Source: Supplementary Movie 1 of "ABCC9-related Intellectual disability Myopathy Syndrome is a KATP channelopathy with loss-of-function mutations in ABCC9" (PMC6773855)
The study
ABCC9 encodes SUR2, a regulatory subunit of ATP-sensitive potassium (KATP) channels. The authors study patients with an ABCC9 splice-site mutation, and mice and zebrafish carrying CRISPR/Cas9-made premature stop codons in the gene (SUR2-STOP). In zebrafish they examine, among other things, how the larval heart works.

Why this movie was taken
It is the wild-type control for a matching movie of a SUR2-STOP mutant. It shows the ventricular area of the heart in a living wild-type larva at 5 days post fertilization, anaesthetised with tricaine, treated to block pigment, and mounted in agarose in dorsal position at about 28 °C. High-speed brightfield, greyscale, single panel, no fluorescent marker. The methods give 150 frames per second; the caption says three entire cardiac cycles are shown, slowed by a factor of 5. No clock or scale bar is visible in the two frames supplied. The authors outlined the ventricle in such image sequences to measure its size in diastole and systole.

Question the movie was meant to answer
How does the ventricle of a wild-type larva change in size and shape during the cardiac cycle?

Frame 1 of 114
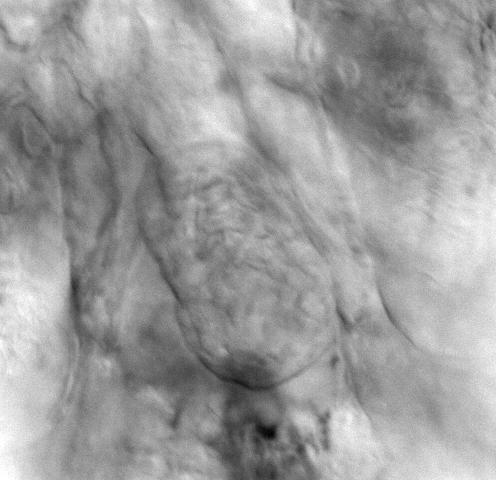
The ventricle of this larval heart is the pumping chamber: a thin muscular wall, lined by endocardium, that by 5 days is normally forming inward trabecular ridges. Blood enters from the atrium through the atrioventricular valve and leaves through the outflow tract. In each beat, an action potential spreads through the coupled cardiomyocytes, calcium enters and triggers sarcomere shortening, and the chamber empties. Repolarisation and calcium removal then let it relax and refill.

KATP channels, built from Kir6 pores and SUR2 subunits, are inhibited by ATP and tie potassium conductance to the cell's energy state, in cardiomyocytes and, in other vertebrates, also in vascular smooth muscle. This wild-type larva, with SUR2 intact, sets the normal range of filling and emptying against which the SUR2-STOP mutant will be judged.

The ventricle is probably relaxed and well filled, at or near the end of diastole: its wall bows outward as a long, smooth oval with a broad, rounded free end, apparently distended from within. The mottled interior probably combines trabeculae and packed blood cells, which brightfield cannot cleanly separate. One frame cannot establish the phase; that depends on whether the wall next moves inward.

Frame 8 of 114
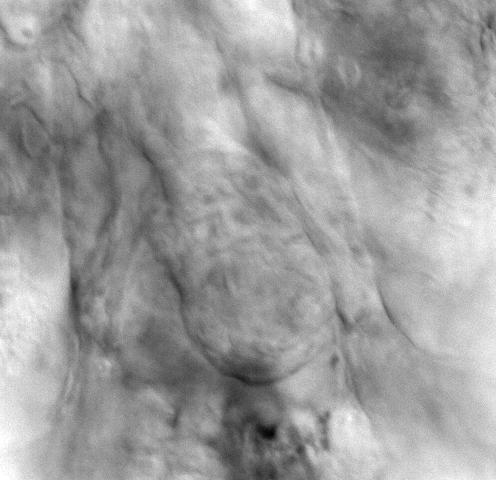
The ventricle has begun to contract and eject, which supports the earlier reading that it started near end-diastole. For about four frames the outline barely changes. Then the leading flank moves inward by about 3–4% of the chamber's width, the free end draws up by under 2% of its length, and the tissue capping the base is pulled toward the free end by about 3%. The opposite flank barely shifts. Some of the asymmetry could be the heart rotating through the focal plane.

Blood leaves almost at once. Beyond the base, the pale tissue that is probably the outflow tract darkens and starts to flicker from about frame 5, as packed blood cells would on entering it, while the mottling in the basal chamber streaks and thins. Much of that mottling is therefore probably blood. Sarcomeres activated by calcium have presumably raised pressure enough to open the outflow valve within a frame or two of the first wall movement, although no leaflets are resolved.

At 150 frames per second this spans about 47 ms. The chamber is still large, so most of the emptying lies ahead.

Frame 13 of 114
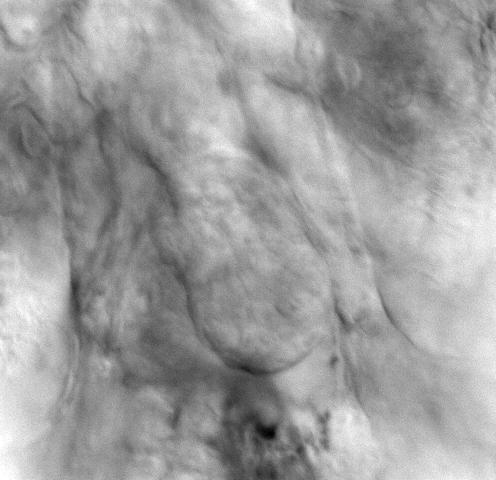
The ventricle is in full ejection, and it now shortens along its length at least as strongly as across it. In 33 ms the free end rises by about 4–5% of the chamber's length, while the tissue capping the base is pulled a few percent toward it. The leading flank moves in by about 4–5% of the width across the broad part, and the opposite flank stays nearly still. Sarcomeres around the chamber are probably shortening together, although tethering or rotation of the heart could exaggerate the one-sidedness.

The outflow tract stays dark and flickering, so blood is still streaming out. At the same time the basal half of the chamber turns paler as its mottling clears, which fits blood cells leaving there first. The dark crescent at the free end thins, while a curved feature near the quieter flank sharpens and persists, possibly a trabecula or wall fold brought into focus as the wall thickens and shifts; brightfield cannot settle this.

The chamber remains broad and rounded, so end-systole has not been reached.

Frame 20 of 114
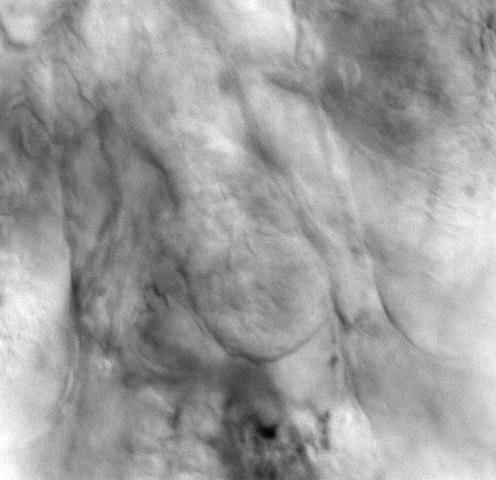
The ventricle is in late systole, and its regions are finishing at different times. The free end keeps drawing toward the base at almost its earlier pace, by about 5% of the chamber's length. The leading flank slows to a near standstill, and the opposite flank stays almost fixed. The tissue capping the base has already started back toward its resting place, so overall length nearly stops changing. Apical sarcomeres are probably still shortening, although tilting of the heart could add to the lift.

Ejection is running down: the flicker in the outflow tract weakens and the tract pales, while separate streaks, probably the last blood cells of this beat, drift away from the heart. Short, sharp creases appear mid-chamber, perhaps trabeculae or wall folds crowding together.

Outside the leading flank, the tissue has been darkening steadily since the contraction began, and a dark fold and rounded contour now emerge in it. This is probably the atrium filling with blood while the ventricle empties.

If three cycles fill 114 frames, each lasts about 250 ms, so after some 127 ms the ventricle is nearing end-systole.

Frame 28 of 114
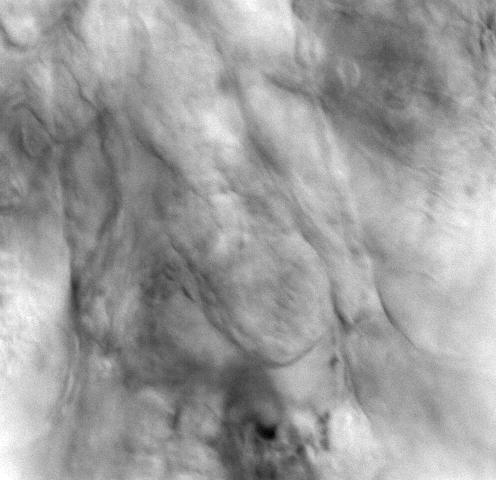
The ventricle passes from end-systole into early relaxation, but its regions are not in step. The free end stops rising for about half of this 53 ms interval. It then slides toward the quieter flank and slips back from the base, while the tissue capping the base finishes returning to rest, so the chamber lengthens at both ends. Over the same last frames the leading flank drops inward by about a tenth of the chamber's width, making the chamber slimmer and more oblique.

The outflow tract has become almost still and pale again, so this late inward move probably drives little ejection. Apical muscle may be releasing while flank muscle still holds tension, or the whole relaxing heart may be swinging and changing shape through the focal plane.

Paired lines now run along the leading flank, possibly the two surfaces of the wall or a fold. Fine ridges near the free end are probably crowded trabeculae or wall wrinkles. Outside the flank, the tissue reaches its darkest around frame 25, as expected if the atrium is now nearly full. No clear refilling of the ventricle is visible yet.

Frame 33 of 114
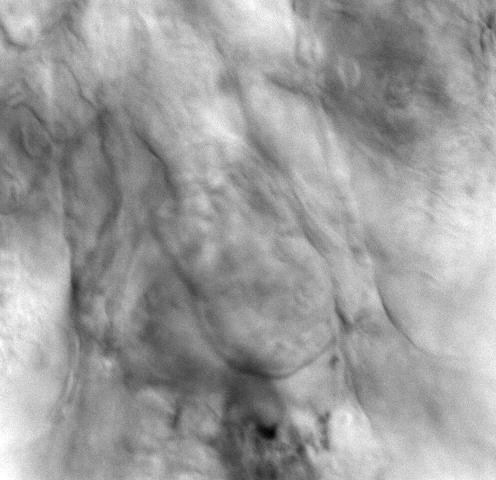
The ventricle is now relaxing and starting to refill. Over the first two frames the free end slips farther from the base while the leading flank still creeps inward to its deepest point. The flank then reverses, and both move outward faster in the last three frames, so the chamber lengthens and widens together. That is hard to explain by a swing of the heart alone. The opposite flank barely moves, again suggesting it is tethered.

Cardiomyocytes are probably clearing calcium, letting cross-bridges detach so that incoming blood stretches the wall. The flank's paired lines blur and partly merge, and the crescent at the free end darkens again, as expected if the wall unfolds. Coarse mottling rearranges abruptly near the base and darkens it, probably blood cells entering.

As this begins, the dark tissue outside the leading flank starts to pale quickly. This reciprocal change suggests that it is the atrium, emptying into the ventricle. In adult zebrafish most ventricular filling occurs during atrial contraction (PMC5278526); the atrioventricular valve itself is not resolved here.

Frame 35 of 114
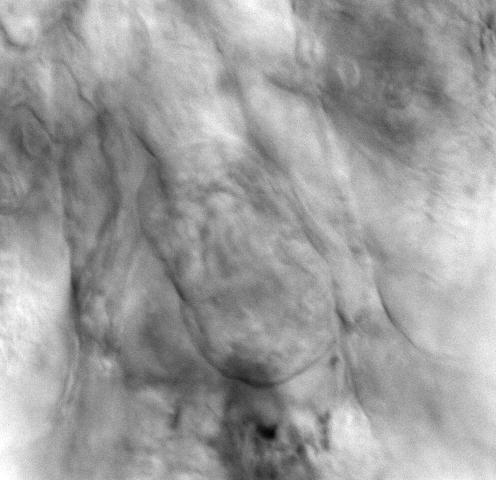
The ventricle is filling quickly: in only about 13 ms the leading flank moves outward by nearly a tenth of the chamber's width, while the free end descends by only a few percent of its length. Lengthening began first, but widening now dominates. The opposite flank holds its position, so the free wall takes up nearly all the visible expansion.

Inside, coarse patches near the base shift and reorganise into curved streaks, probably blood cells swept in with the inflow. Over the same two frames the dark tissue outside the flank clears almost completely, as an atrium would on emptying. If the cycle lasts about 250 ms, this surge comes late, which also fits atrial contraction driving it, though displacement of that tissue by the widening ventricle could add to the change.

The flank unfolds unevenly. Its basal part bulges, but a notch persists midway, with two lines below it, perhaps the wall's two surfaces or a remaining fold, so wall thinning there is unproven.

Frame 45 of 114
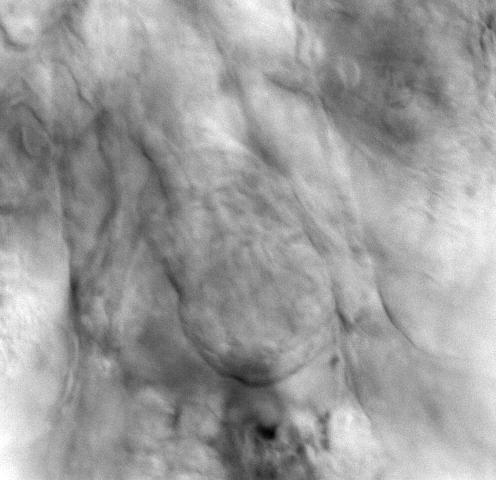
The ventricle finishes filling, pauses at end-diastole, and then starts its next contraction and ejection. Over the first half of this 67 ms interval the outline barely grows, and the streaked interior resolves into a sharp, granular pattern that stays largely in place, as if the blood cells have slowed once inflow ends. A thin arc caps the base while the tissue beyond it stays pale and still, so it probably marks the boundary with the outflow tract, closed for now.

From about frame 43 the pattern smears and that tract darkens and flickers, so blood is already leaving. The free end has returned only slightly toward the base by then, while the tissue capping the base is pulled toward the free end by about 3% of the chamber's length. The wall is presumably being reactivated by calcium, and any pressure rise before ejection is too brief to separate here. Recurrence after about 38 frames gives a cycle near 250 ms, roughly 240 beats per minute.

Below the flank's notch, the paired lines give way to one rounder contour. The notch itself persists at full filling, so a remaining fold looks less likely than a lasting wall contour or attachment.

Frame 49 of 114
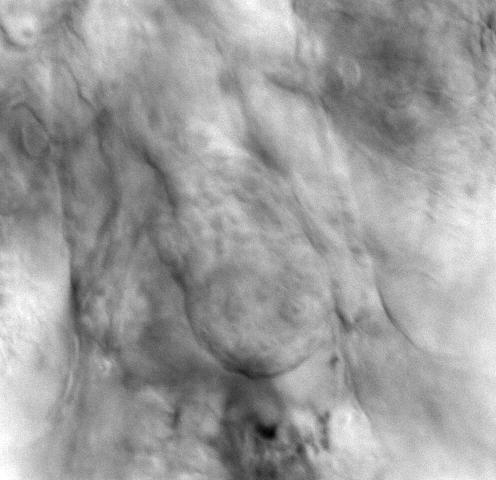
The ventricle is now clearly contracting again, and blood is leaving in force. Over about 27 ms the free end rises steadily toward the base by 3–4% of the chamber's length, and the tissue capping the base moves toward the free end by about as much. The leading flank moves in by roughly 3–5% of the width, and the opposite flank stays put. The same flank leads as at this stage of the first beat, about 38 frames earlier, so the uneven motion is a reproducible feature of this heart, whether it comes from activation, tethering or its tilt in the body.

The outflow tract reaches its darkest in this interval, flickering from frame to frame as a dense stream of blood cells would, while the basal half of the chamber pales. Calcium-activated sarcomeres are thus probably well into ejection. Toward the free end, curved, ring-like features emerge in the last two frames, possibly trabeculae crowding or coming into focus, though swirling blood is not excluded. The crescent at the free end thins again, while the notch persists and sharpens, favouring a lasting wall contour or attachment.

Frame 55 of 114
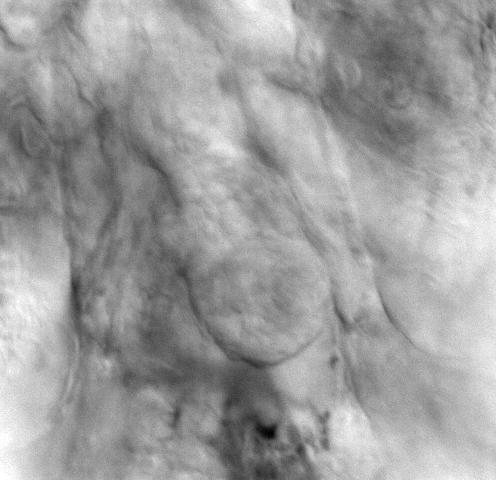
The ventricle is in mid-systole of its second beat, and its free end keeps drawing toward the base at a fairly steady pace. It rises by 4–5% of the chamber's length in 40 ms, while the opposite flank barely moves and the leading flank comes in modestly. Lengthwise shortening is prominent at the matching stage of the first beat too, as expected if apical sarcomeres keep shortening while blood is ejected. In the outflow tract the dense dark stream thins over this interval into separate moving streaks, so the peak of ejection has passed.

An arched border sharpens from the notch toward the opposite flank, so the apical part now looks like a nearly round compartment. It could be a contracting wall or trabecular ridge coming into focus. It is less likely to be the base of the ventricle, because blood mottling filled both sides of it in diastole and the outflow begins beyond a separate arc farther up.

Toward the base, oblique rows appear and then hold their pattern for several frames while blood is still streaming out. They are therefore probably trabeculae or wall texture exposed as the blood clears. The ring-like features fade within about 20 ms, which weakens a stable trabecular origin for those.

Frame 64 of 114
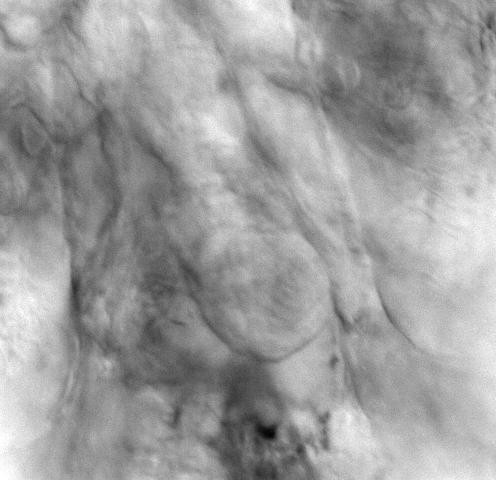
The ventricle reaches end-systole of its second beat. Its free end rises by only about another 2–3% of the chamber's length over the first 40 ms or so, then stops and slides toward the quieter flank, with at most a slight return away from the base. In the last 20 ms the leading flank starts to flatten inward, making the chamber slimmer and more oblique. The first beat showed the same order about 38 frames earlier, so this late regional mismatch is reproducible. The outflow tract is almost quiet by then, with only slow streaks drifting away, so the late flattening probably ejects little. Flank muscle may still be holding tension while apical muscle stops, though a repeated swing of the heart would look similar.

The arched border persists, and its shoulder near the notch sharpens, which favours a wall or ridge over blood. The tissue capping the base moves back toward its resting place meanwhile.

Outside the leading flank, dark folds return and the tissue reaches its darkest for this beat. Darkening as the ventricle empties again fits an atrium filling with blood. No clear refilling of the ventricle is visible yet.

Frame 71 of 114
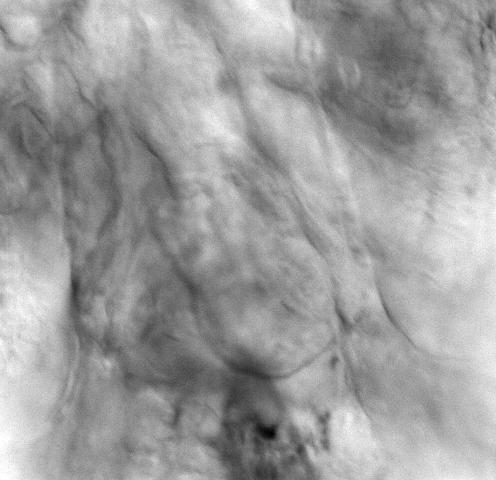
The ventricle passes from end-systole into its second refilling, and here too the regions move out of step. Over the first 27 ms the free end slips away from the base by about 3% of the chamber's length, while the leading flank still moves inward by about 8% of the width to its deepest point and its paired lines sharpen. The shape nearly holds for a frame or two, then flank and free end push outward together. This repeats the first beat about 38 frames later, so the order is reproducible. With the outflow tract quiet, the flank's move is probably a change of shape in relaxing muscle, or a swing of the heart, rather than further ejection.

Inflow, likely driven by the atrium, then stretches the wall. Coarse mottling, probably incoming blood cells, shifts abruptly in the last frames, just as the dark tissue outside the flank begins to clear, as an emptying atrium would. The flank's lines blur together and the free end's crescent darkens, as expected if the wall unfolds.

The arched border loses definition as relaxation proceeds, leaving only a faint arc from the notch. That favours a contracted wall or ridge, though a focus shift could hide a boundary.

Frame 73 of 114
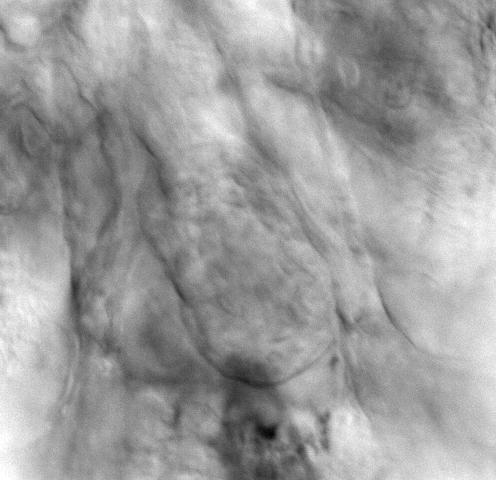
The ventricle is in the rapid phase of its second filling. In about 13 ms the leading flank moves outward by a little under a tenth of the chamber's width, while the free end descends by only about 3–4% of its length and the opposite flank stays fixed. This nearly matches the first beat 38 frames earlier, so the uneven expansion is reproducible. The dark tissue outside the flank clears almost fully in the same two frames. That pairing and the speed fit a late push of blood from the atrium, stretching muscle that has already relaxed, though the widening ventricle also pushes into that space.

The paler, smoother apical region takes on fine streaks continuous with the basal mottling, probably blood cells spreading toward the free end, though refocusing could contribute. A faint arc from the notch lingers midway before dissolving; what it is remains unsettled. The paired lines separate again below the notch, probably the wall's two surfaces or a fold.

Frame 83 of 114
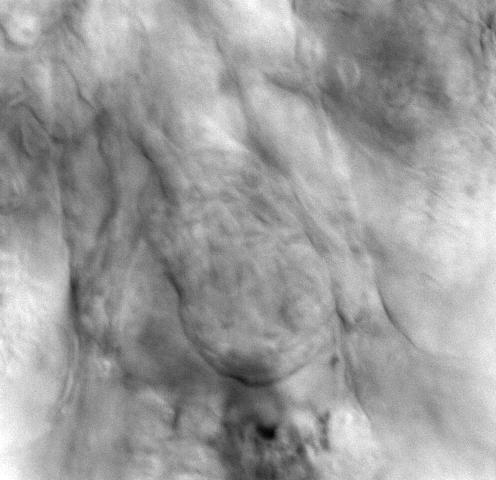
The ventricle completes its second filling, pauses at end-diastole and then begins a third contraction that is already ejecting. In the first 13 ms or so the free end makes its last small descent. The flank below the notch then rounds out slightly as its paired lines give way to one contour, as expected if incoming blood smooths a fold in the relaxed wall.

For about 40 ms some dark spots inside stay almost in place, so inflow has probably slowed or stopped. Spots that still could also be trabeculae, so this mottling need not all be blood cells. An arc again caps the base, with pale, quiet tissue beyond it, as expected of the boundary with the outflow tract while no blood crosses it.

From about frame 81 that tract darkens and flickers while the pattern in the chamber smears, so blood cells are leaving. The basal fringe of the chamber is pulled toward the free end by about 3% of the length, the basal bulge fades and the notch shifts inward, though the free end has barely retreated. Early emptying thus shows first at the base. The timing again fits a 250 ms cycle.

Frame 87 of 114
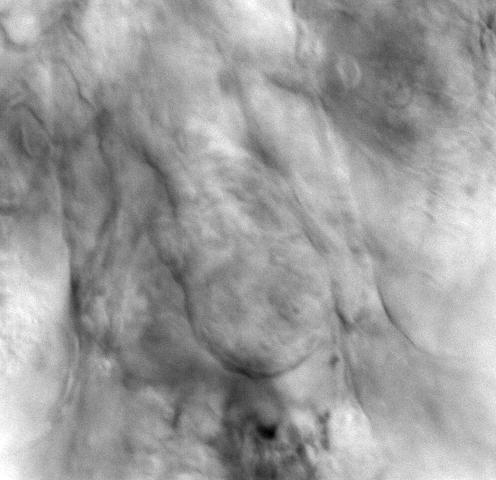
The ventricle is now clearly in its third contraction, and ejection is at its height. Over 27 ms the free end rises toward the base by about 3% of the chamber's length, the leading flank moves in by roughly 4–5% of the width, and the opposite flank stays put. This closely matches the second beat 38 frames earlier, so contraction is regular from beat to beat. The outflow tract reaches its darkest for this beat, with a flickering stream of what are probably packed blood cells, while the basal half of the chamber turns paler.

The flank near the notch becomes more scalloped and the crescent at the free end thins, probably because the muscle wall bunches and moves through focus. In the basal half, small dark spots shift for a frame or two and then dissolve into coarse, pale mottling, as departing blood cells would. A dark patch near the quieter flank keeps its place throughout, favouring a trabecula there. An arc from the notch also re-forms above a rounder apical region. Its link to contraction favours a muscular ridge, though a shift of focus remains possible.

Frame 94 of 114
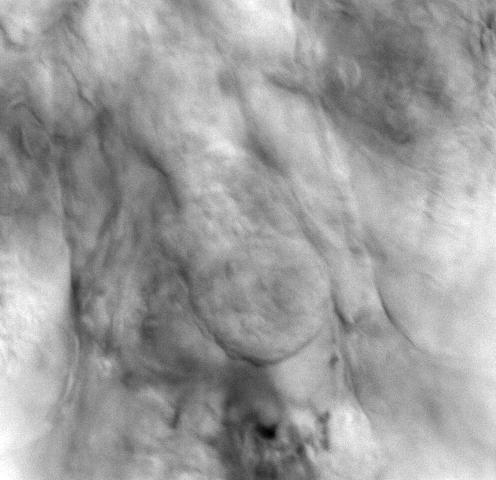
The ventricle is in mid to late systole of its third beat, and its apical muscle keeps shortening as the outflow runs down. Over 47 ms the free end draws steadily toward the base by about 5% of the chamber's length. The leading flank comes in only modestly and the opposite flank hardly moves, much as in the second beat 38 frames earlier. The dark stream in the outflow tract thins and has nearly cleared by the end, so most of this beat's blood has probably left. Three similar contractions point to stable activation and regular calcium cycling.

The arc from the notch becomes a fuller dome, closing off a nearly round apical region as before. Its return at this phase fits a ridge or fold of contracting wall. Toward the base, oblique rows reappear and hold their pattern from frame to frame, so they are probably trabeculae or wall texture. A short dark mark appears just inside the notch and lasts several frames, rising slightly with the wall, so it may be a trabecular crease. Outside the leading flank, the tissue darkens steadily and a fold in it sharpens, consistent with the atrium refilling.

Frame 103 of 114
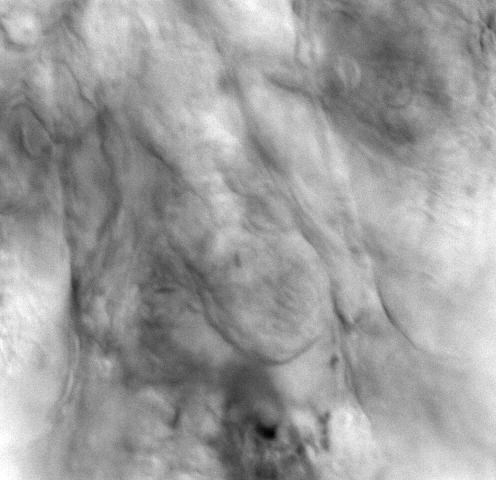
The ventricle reaches end-systole of its third beat and probably begins regional relaxation. Over the first 30 to 40 ms the free end rises only about another 2% of the chamber's length, then holds. By the current frame it has slid toward the quieter flank and slipped slightly back, while the leading flank begins to flatten inward. Three beats now share this order. The outflow tract is already pale and quiet, so the flattening probably belongs to shape change during relaxation more than to ejection; flank muscle holding tension longer, or a repeated swing of the heart, could produce it.

The short dark mark inside the notch persists, rising with the free end and then moving inward with the flank. That favours a trabecula or crease over a passing blood cell. Fine oblique ridges appear apically, probably crowded trabeculae.

Outside the leading flank, the tissue reaches its darkest around frame 100, and small dark marks sharpen and edge toward the ventricle. This is probably the atrium near its fullest, perhaps with its wall or the atrioventricular junction in view, but no valve is resolved. Clear refilling has not begun.

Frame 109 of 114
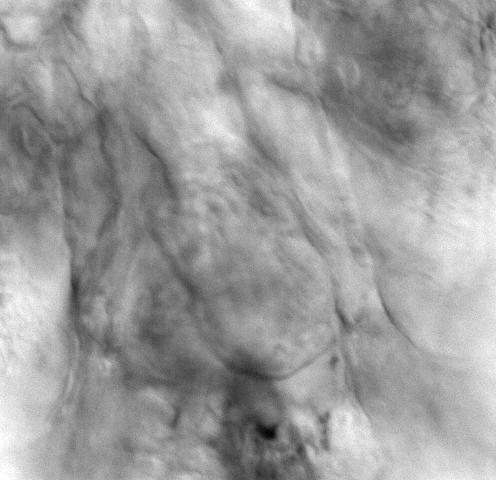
The ventricle passes from end-systole into its third refilling, in the same order as before. For about 27 ms the free end slips slowly away from the base, while the leading flank first moves inward by about another 8% of the chamber's width, reaching its deepest point around frame 106. In the last two or three frames flank and free end push outward together, with the flank moving most and the opposite flank staying put. The slow phase is probably cardiomyocytes clearing calcium and losing tension; the fast one fits inflow, likely atrial, stretching the already relaxed wall.

As the chamber widens, the flank's paired lines blur and mostly merge, the crescent at the free end darkens, and coarse mottling, probably incoming blood cells, appears in the basal half. The short dark mark inside the notch dissolves just before the expansion. It is therefore more likely a crease that exists only in contracted muscle than a permanent trabecula, though refocusing could also hide it. Outside the flank, the dark tissue and its marks last until the wall expands and then clear rapidly, as expected of an atrium emptying into the ventricle.

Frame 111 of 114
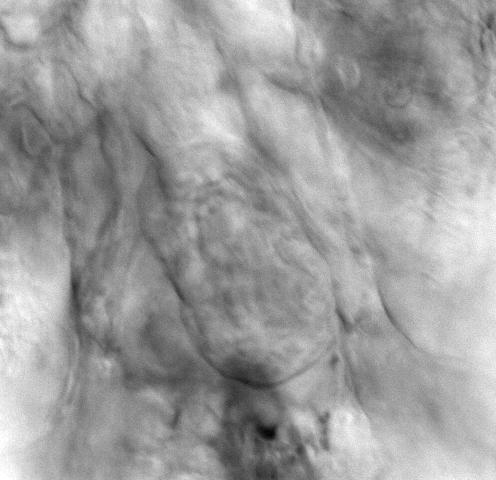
The ventricle is in the rapid phase of its third filling, with inflow stretching the wall faster than the slow relaxation before it. In 13 ms the leading flank moves out by nearly a tenth of the chamber's width, while the free end descends by about 3% of its length. The opposite flank stays fixed. This matches the two earlier beats 38 frames apart, so filling is as regular as contraction. The dark tissue outside the flank clears in the same two frames for the third time, and the outflow tract stays pale and quiet. Blood is therefore probably moving from atrium to ventricle only, driven by atrial contraction, although the valve between them is not seen.

The smooth apical region takes on short streaks at once, then finer mottling, as expected if blood cells spread toward the free end; refocusing could contribute. A pale, beaded column inside the basal flank stays recognisable throughout, so it may be a trabecula rather than passing cells. Paired lines reappear below the notch even as the wall is stretched, so expansion does not simply erase them. They are therefore more likely the wall's two surfaces than a contraction fold.

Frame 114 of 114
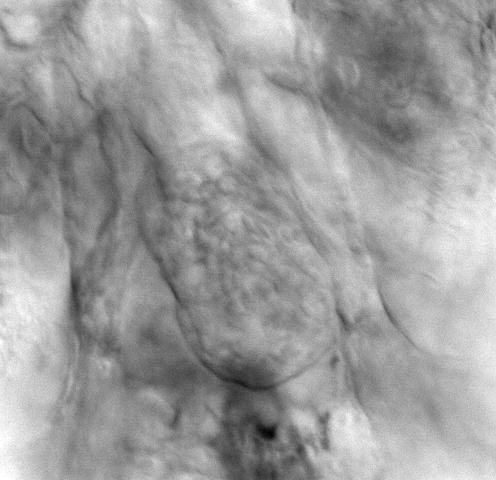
The ventricle is completing its third filling, and inflow is running down. In the first 7 ms or so the leading flank and free end make small outward moves, roughly 1–2% of the chamber's size. The outline then almost holds, with the opposite flank fixed throughout. The relaxed wall is probably nearly as stretched as this beat's inflow will take it; a fourth contraction is not seen.

Inside, the pattern breaks into short oblique grains that spread through the mid-chamber and largely keep their places over the last two frames, as expected of blood cells slowing. The pale column near the basal flank still persists, favouring a trabecula, and the paired lines below the notch remain, as two wall surfaces would.

The heart ends close to its starting phase, as expected after three cycles of 38 frames and consistent with my reading of the first frame as near end-diastole. In this wild-type larva, each beat turns a broad oval into a shorter, slimmer, more oblique one, then restores it mostly in a late, rapid surge.

